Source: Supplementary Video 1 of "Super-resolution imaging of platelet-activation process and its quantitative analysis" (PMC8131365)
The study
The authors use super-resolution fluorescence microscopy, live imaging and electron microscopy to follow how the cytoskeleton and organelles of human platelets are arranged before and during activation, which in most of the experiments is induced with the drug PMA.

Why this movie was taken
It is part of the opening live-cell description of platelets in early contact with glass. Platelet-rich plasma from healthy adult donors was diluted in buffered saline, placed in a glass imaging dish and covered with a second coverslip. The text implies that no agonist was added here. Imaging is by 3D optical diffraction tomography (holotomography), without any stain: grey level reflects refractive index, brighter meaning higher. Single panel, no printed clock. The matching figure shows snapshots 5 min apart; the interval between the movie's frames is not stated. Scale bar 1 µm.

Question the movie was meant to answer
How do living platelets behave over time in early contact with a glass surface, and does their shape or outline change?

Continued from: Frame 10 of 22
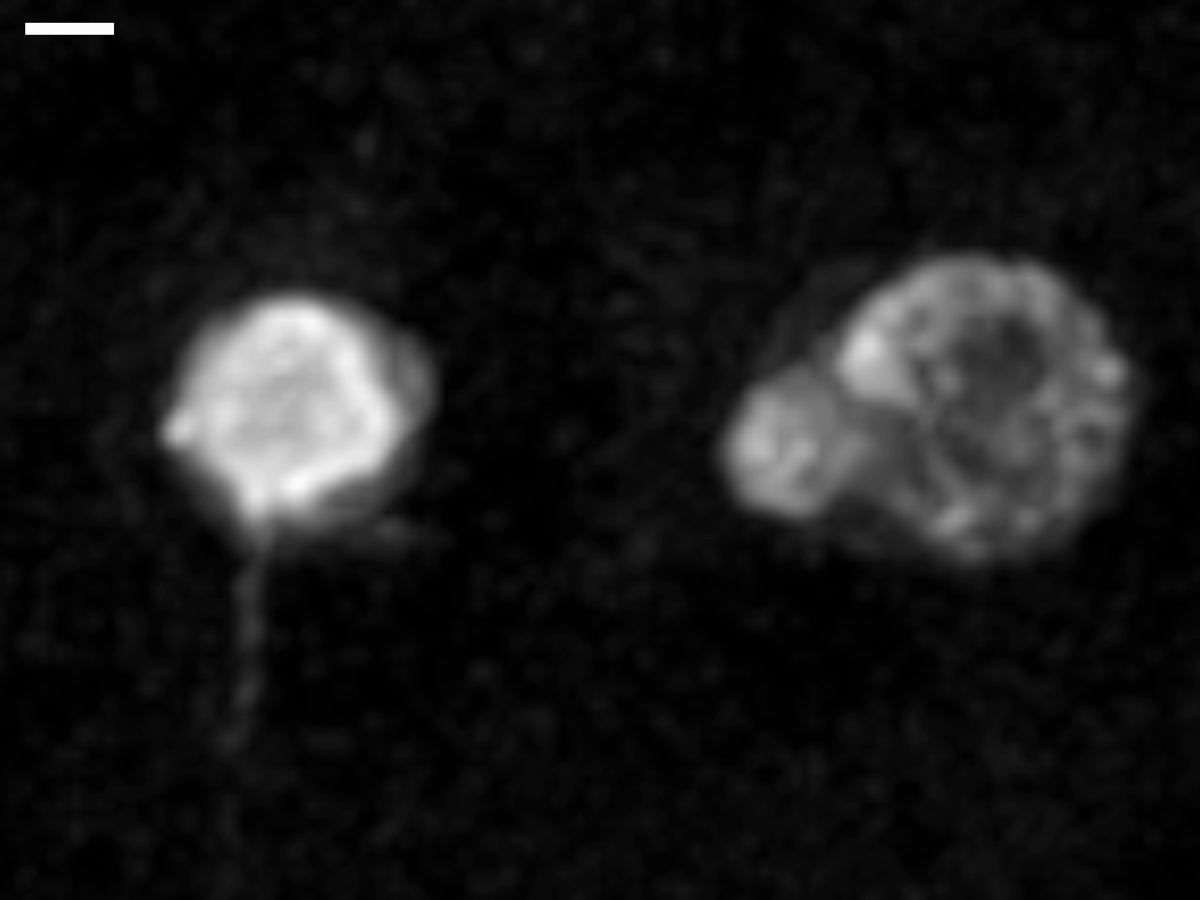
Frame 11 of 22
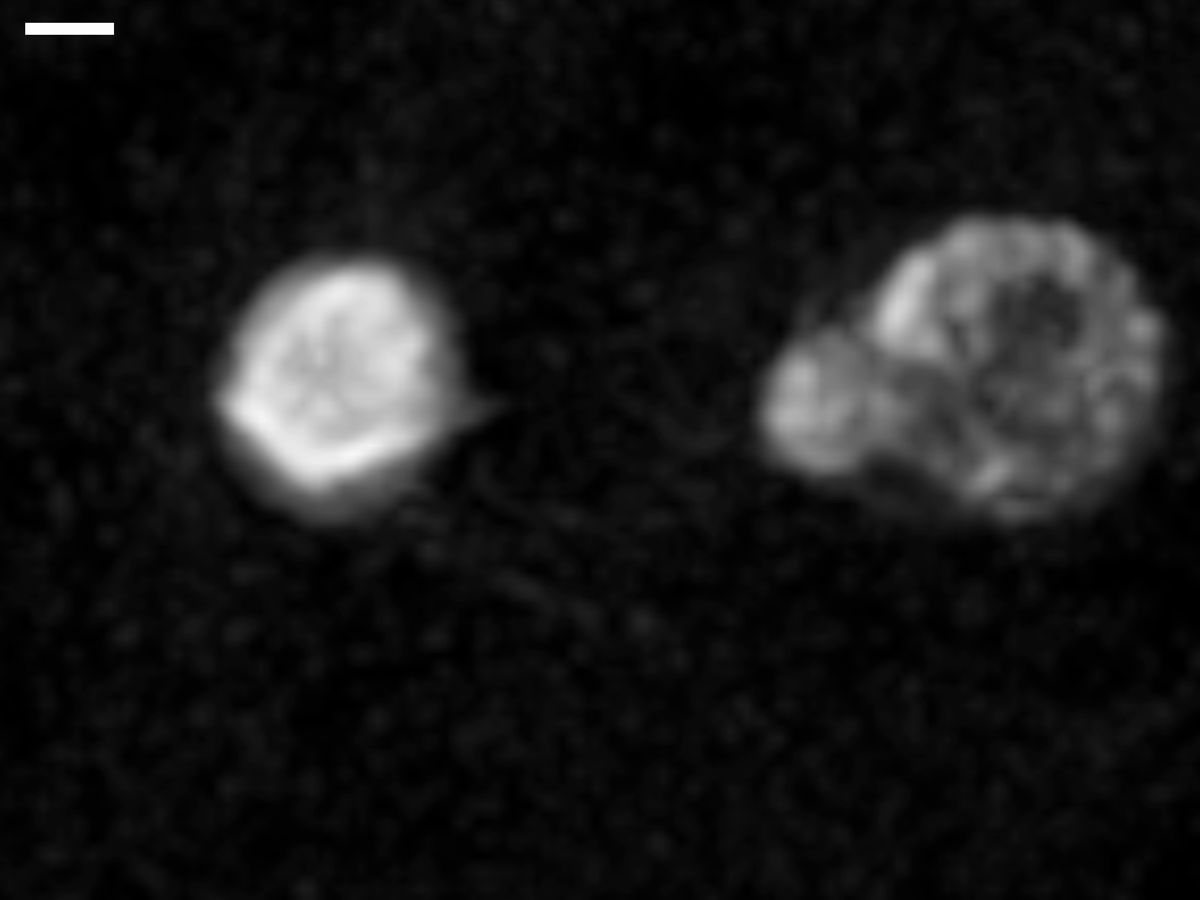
The isolated platelet's long process has left its earlier direction, probably by swinging away rather than by being withdrawn. The dense taper at its root has become a blunt corner, which alone would suit retraction. But a faint oblique streak, roughly 2.5 µm long, now lies beyond the same part of the body and runs outward toward the neighbour's side. It is weak but stands above the background texture, so it is probably this process, or the second one beside it, lying mostly outside the imaged plane. A process that changes direction this far between frames does not have a stably anchored tip. Partial disassembly of its actin bundle cannot be excluded.

The platelet now bears a short, low-index point, roughly 0.4 µm long, facing its neighbour, perhaps a new filopodium. The far-side bead has merged into a dense corner, and the separate fold has given way to a smoother, thin rim, widest below the body. At about 2.8 by 3.1 µm, with dense material still mostly peripheral, the platelet exchanges protrusions without clear spreading or central organelle gathering.

The neighbour keeps its lobe and low-index pocket, and the two cells hold nearly the same spacing.

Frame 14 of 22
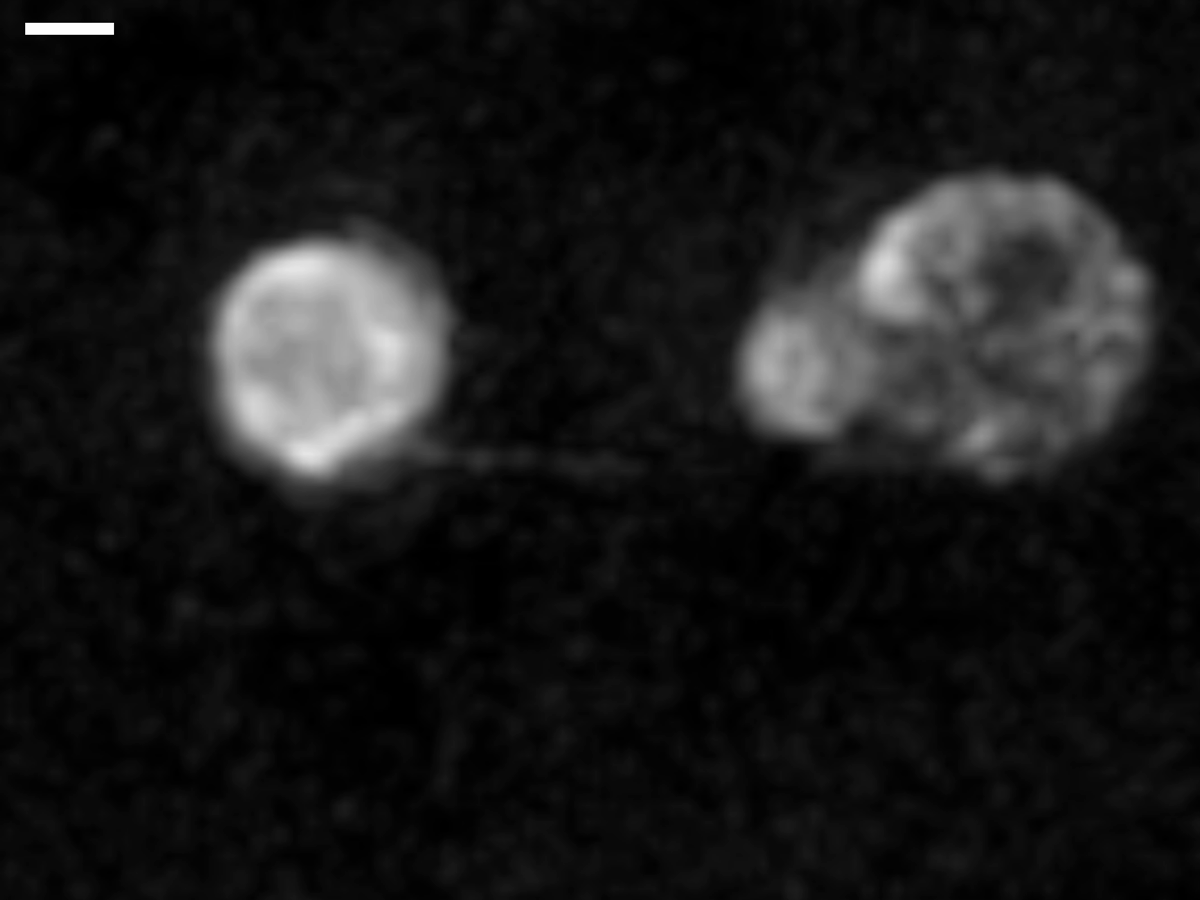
The isolated platelet now shows two long, thin processes on the side facing its neighbour, probably filopodia built from bundled actin. A short, thick one of about 1.5 µm came first, with a thinner, fainter one beside it. Next came a straight one of about 3.5 µm, with a fainter segment diverging beneath it from nearly the same root; then a single thin, beaded process of nearly 3 µm remained. The direction changed by tens of degrees while the cells kept their spacing and the dense spots inside the body barely turned, so the processes are probably swinging freely rather than stuck at their tips, and moving in and out of the imaged plane. No contact with the neighbour is resolved.

The body rounded to about 2.7 µm, and its dense ring around a paler centre is clearer. The whole section has also become less dense, by roughly 10% of its contrast, while the neighbour's lobe kept its own. Water uptake, loss of content or a new imaged level could each do this. There is no spreading or central organelle gathering.

The neighbour keeps its pocket, and its lobe sits about 0.1 µm further from the body.

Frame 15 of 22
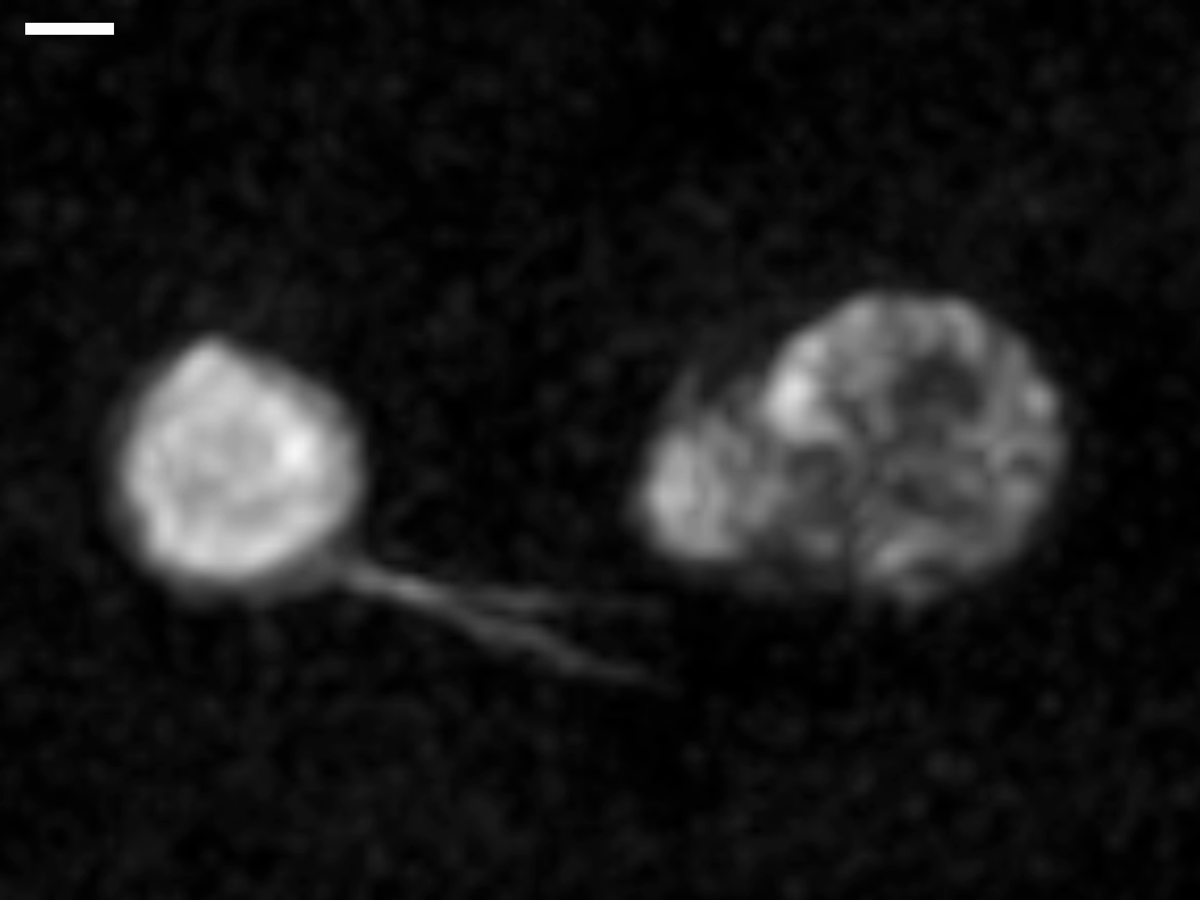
The isolated platelet now shows a forked process, its longest so far, rising from the same corner as the single thin one before. A shared stem of about 1 µm splits into two branches; the lower reaches roughly 4 µm from the body, and the fainter upper one keeps nearly the earlier process's direction. The fixed root and earlier paired segments suggest that two filopodia persist side by side, their actin bundles probably lying together near the base, and swing in and out of the imaged plane. This weakens the idea that separate processes keep being replaced. New tip growth could add length, but one interval cannot separate it from reorientation.

The body has pushed up a blunt point opposite the fork, and its paler centre is smaller and more mottled. That could be granules shifting inward or a tilted cell; at about 2.7 by 2.9 µm, it has not spread.

The neighbour has begun to change: its lobe, now with a faint spike, sits about 0.2 µm further from the body than in frame 11, and a second low-index area is opening beside the lobe. Both cells jumped over 1.5 µm, but to within 0.1 µm of each other and of a platelet in the study's companion movie, so the stage probably moved and the jump does not argue against adhesion.

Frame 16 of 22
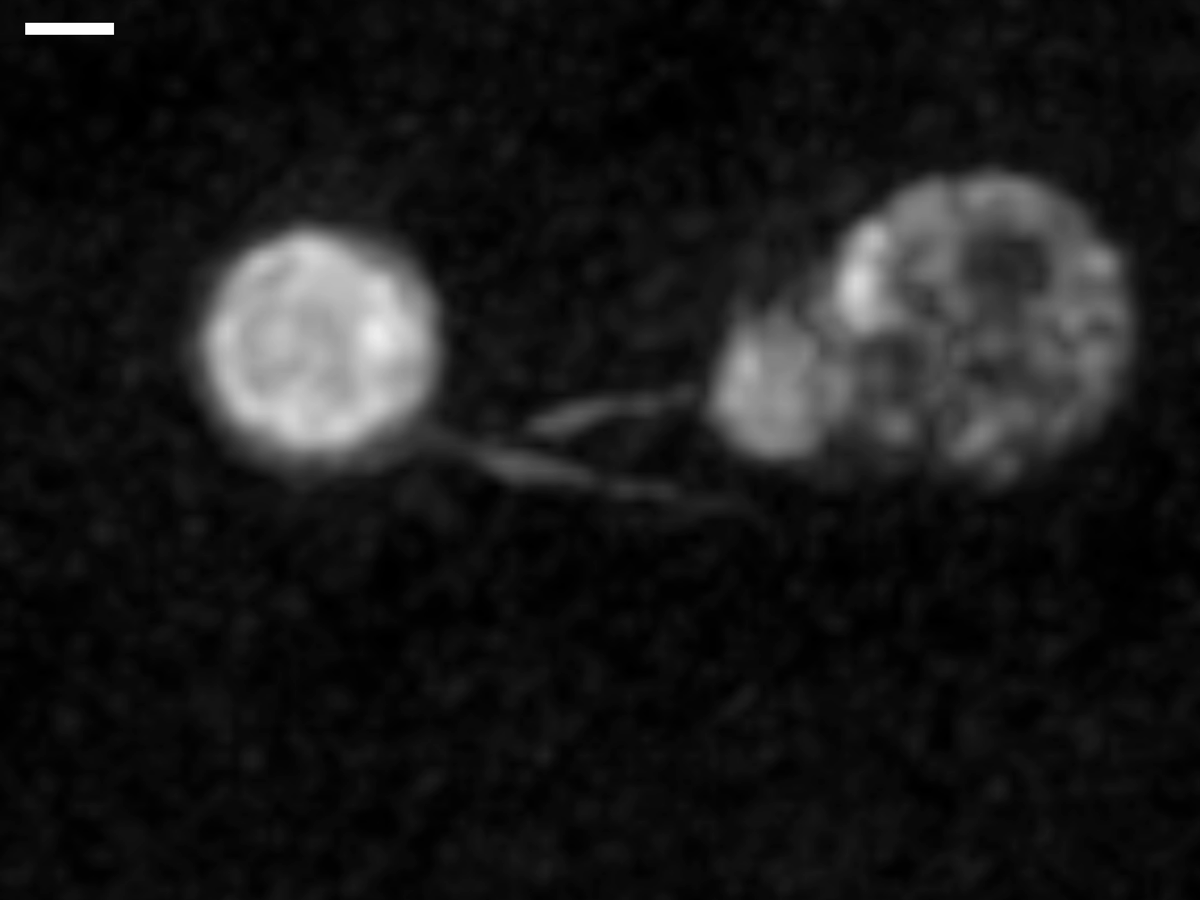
The isolated platelet keeps its two filopodium-like processes, which have now splayed apart and swung toward the neighbour. The lower still reaches nearly 4 µm from its corner root, so continued growth is not evident. About 2 µm of the upper is visible; its near end fades out about 1 µm from the body but points back toward the same corner, so its base has probably left the imaged plane rather than broken. The dense patch inside the body stayed in place, so in-plane rotation does not explain the swing; flexible actin-filled processes moving in the fluid would.

The upper tip ends within about 0.2 µm of the neighbour's lobe. Contact is possible but unresolved, and the near-constant spacing during shared drift gives no sign of pulling.

The body's blunt point has subsided into a 2.7 µm circle, without spreading. Its paler centre has broadened again, weakening my suggestion of granules shifting inward. The neighbour keeps its low-index pocket, and its lobe now has a faint, spiky fringe.

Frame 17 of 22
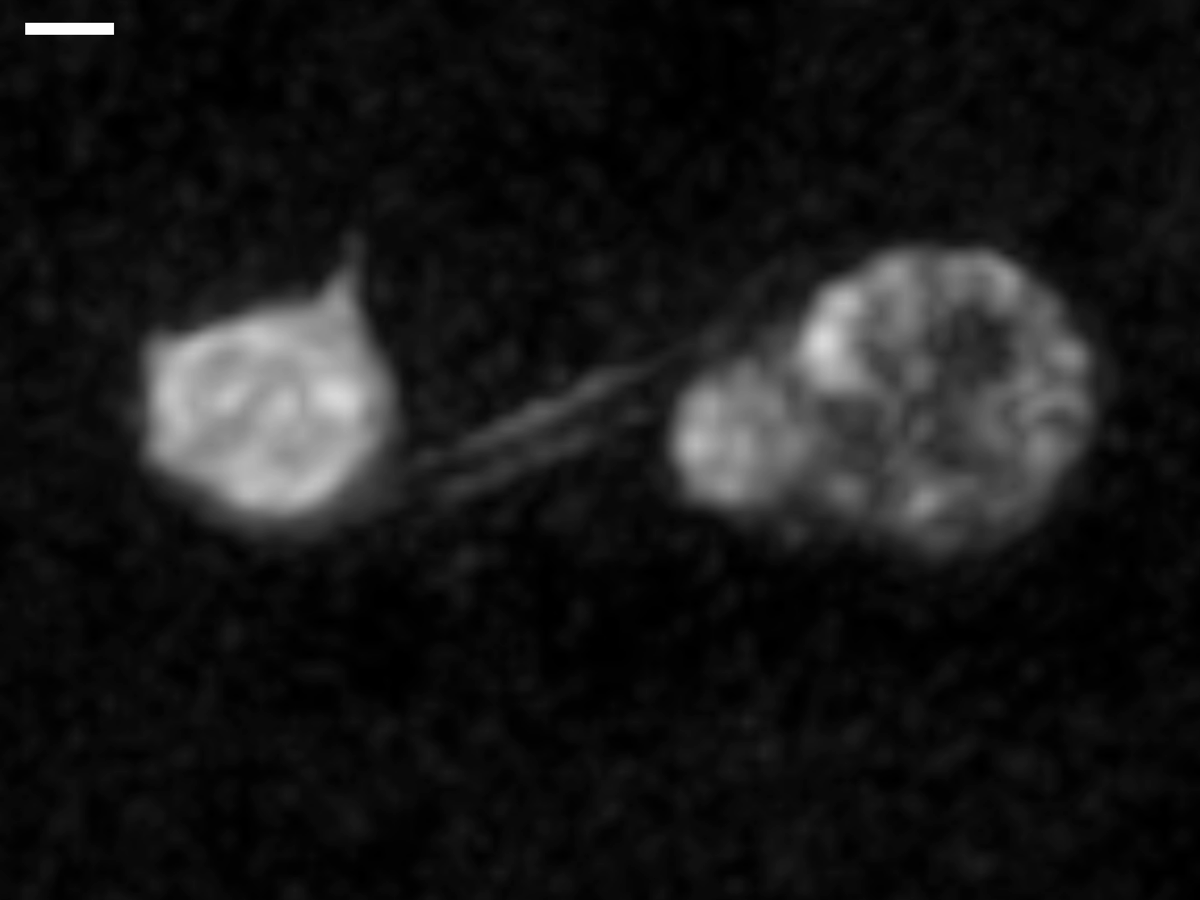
The isolated platelet has opened a second protrusion site while keeping its paired filopodium-like processes. A broad-based, tapered point about 0.9 µm long now rises from a formerly smooth shoulder, and the round body has become angular, with a flattened far side between two corners. Actin pushing locally and tension drawing the cortex straight between corners would explain this, although a tilt could expose an existing process. The dense internal patch keeps its place, so in-plane rotation is unlikely.

The two older processes now run nearly parallel past the neighbour's lobe, the lower having swung by about 30°; this supports freely moving filopodia. Their roots are faint, and contact with the lobe remains unresolved.

Distinct dense spots now interrupt the paler centre, and the section as a whole has lost another 7% or so of its contrast while the neighbour's lobe has not changed. Granules may be moving inward in a more dilute cytoplasm, but one frame cannot separate that from a new imaged level. The body has not spread, at about 2.8 by 2.5 µm. The neighbour keeps its pocket, but its lobe has lost the faint fringe. The two cells hold their spacing to about 0.2 µm through the field's roughly 1 µm shift.

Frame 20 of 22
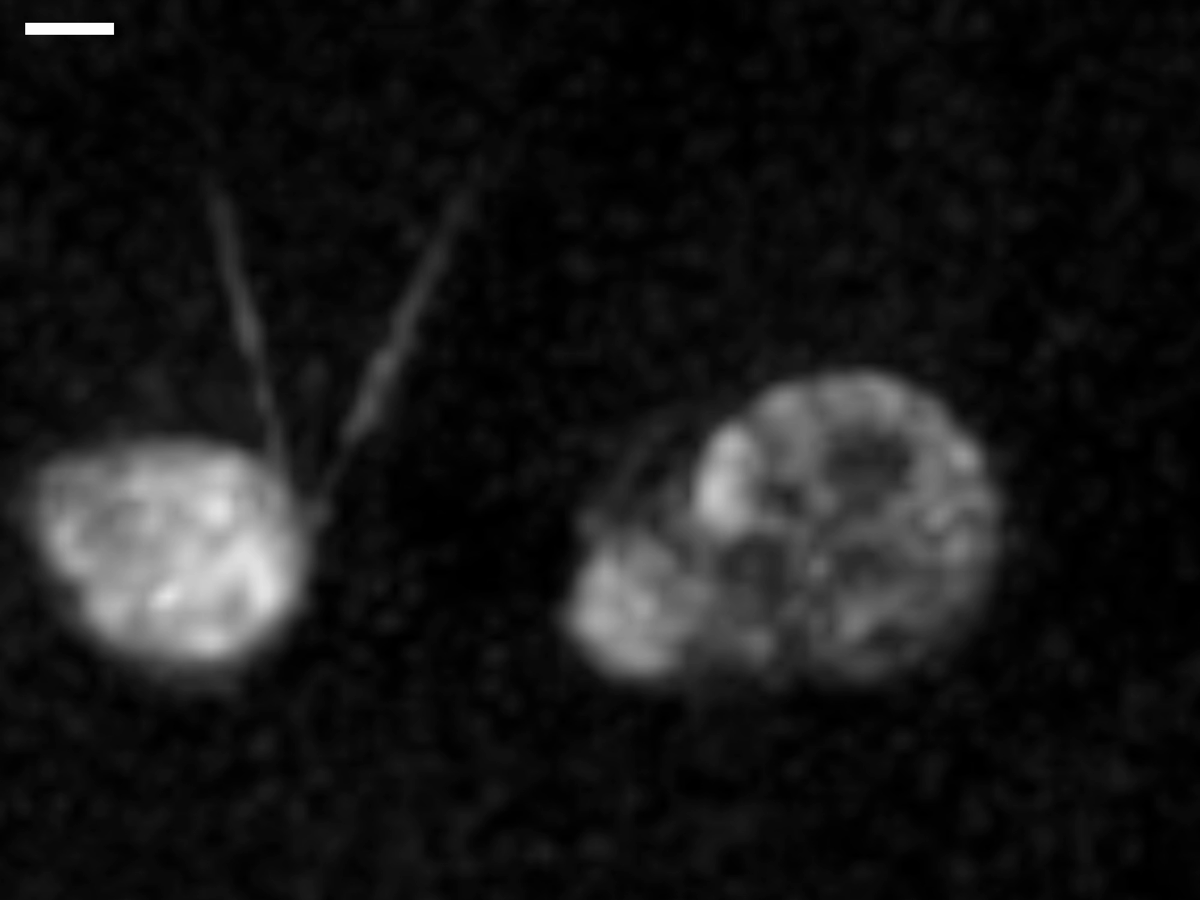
The isolated platelet's two filopodium-like processes have swung together away from the neighbour, then opened into a V. They turned step by step, one by roughly 80° and the other by about 40°, and now stand nearly 40° apart, traceable for about 3.5 and 4.3 µm. The dense spots inside the body turned by only about 10° or less per step while most of this swing took place, so the processes bend or pivot at their base. In the last step the spots no longer match at any rotation and the root lies on a shifted nub, so the body probably tilted as well. Thermal motion or flow acting on slender actin bundles would suffice. The processes left the lobe without changing the cells' spacing, so any contact formed no lasting attachment.

The newer tapered point shrank to a corner and vanished, through retraction or tilt. The body rounded, then became oval and notched, about 3.0 by 2.5 µm, still without spreading or clear central gathering.

The neighbour's lobe swung about 10° around its body, back, and out again, and now sits about 3.1 µm from the body's centre instead of 2.9. A faint, thin veil spans the opening gap. A hinged lobe fits a loosely joined small platelet, though turning of the pair in depth is possible.

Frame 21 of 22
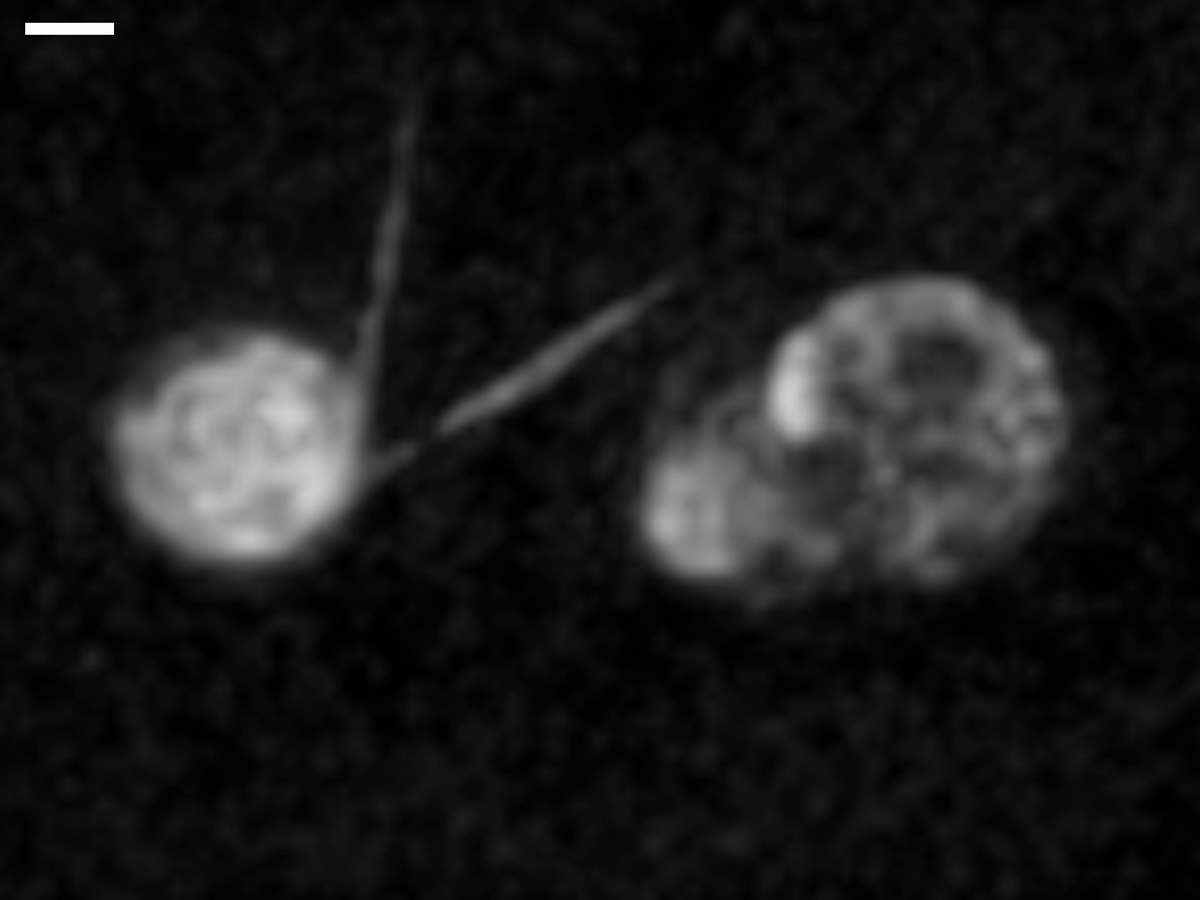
The isolated platelet's two filopodium-like processes have swung back toward the neighbour together, by roughly 20° and 30°, which supports long-lived, freely moving filopodia rather than a repeated cycle of growth and loss. Each is traceable for about 4 µm; the slightly greater length of one could be growth or simply a better fit to the imaged plane. The main dense spots inside the body keep their arrangement, so this swing came mostly from pivoting at the base, not from rotation of the whole cell. The lower process is interrupted about 0.8 µm from its root, probably where it bends or dips out of plane, and is densest about 1.75 µm out. It points past the neighbour's lobe without touching it.

The body has regained a rounder outline of about 2.8 by 2.6 µm. Its notch has been replaced by one on the upper far side, partly filled with low-index membrane, but it has not spread or gathered its organelles centrally.

The neighbour keeps its displaced lobe, pockets and faint veil. Both cells shifted about 1.4 µm with the field, yet to within 0.1 µm of each other; holding their places like this, while an unattached platelet left the field early on, fits some attachment to the glass.

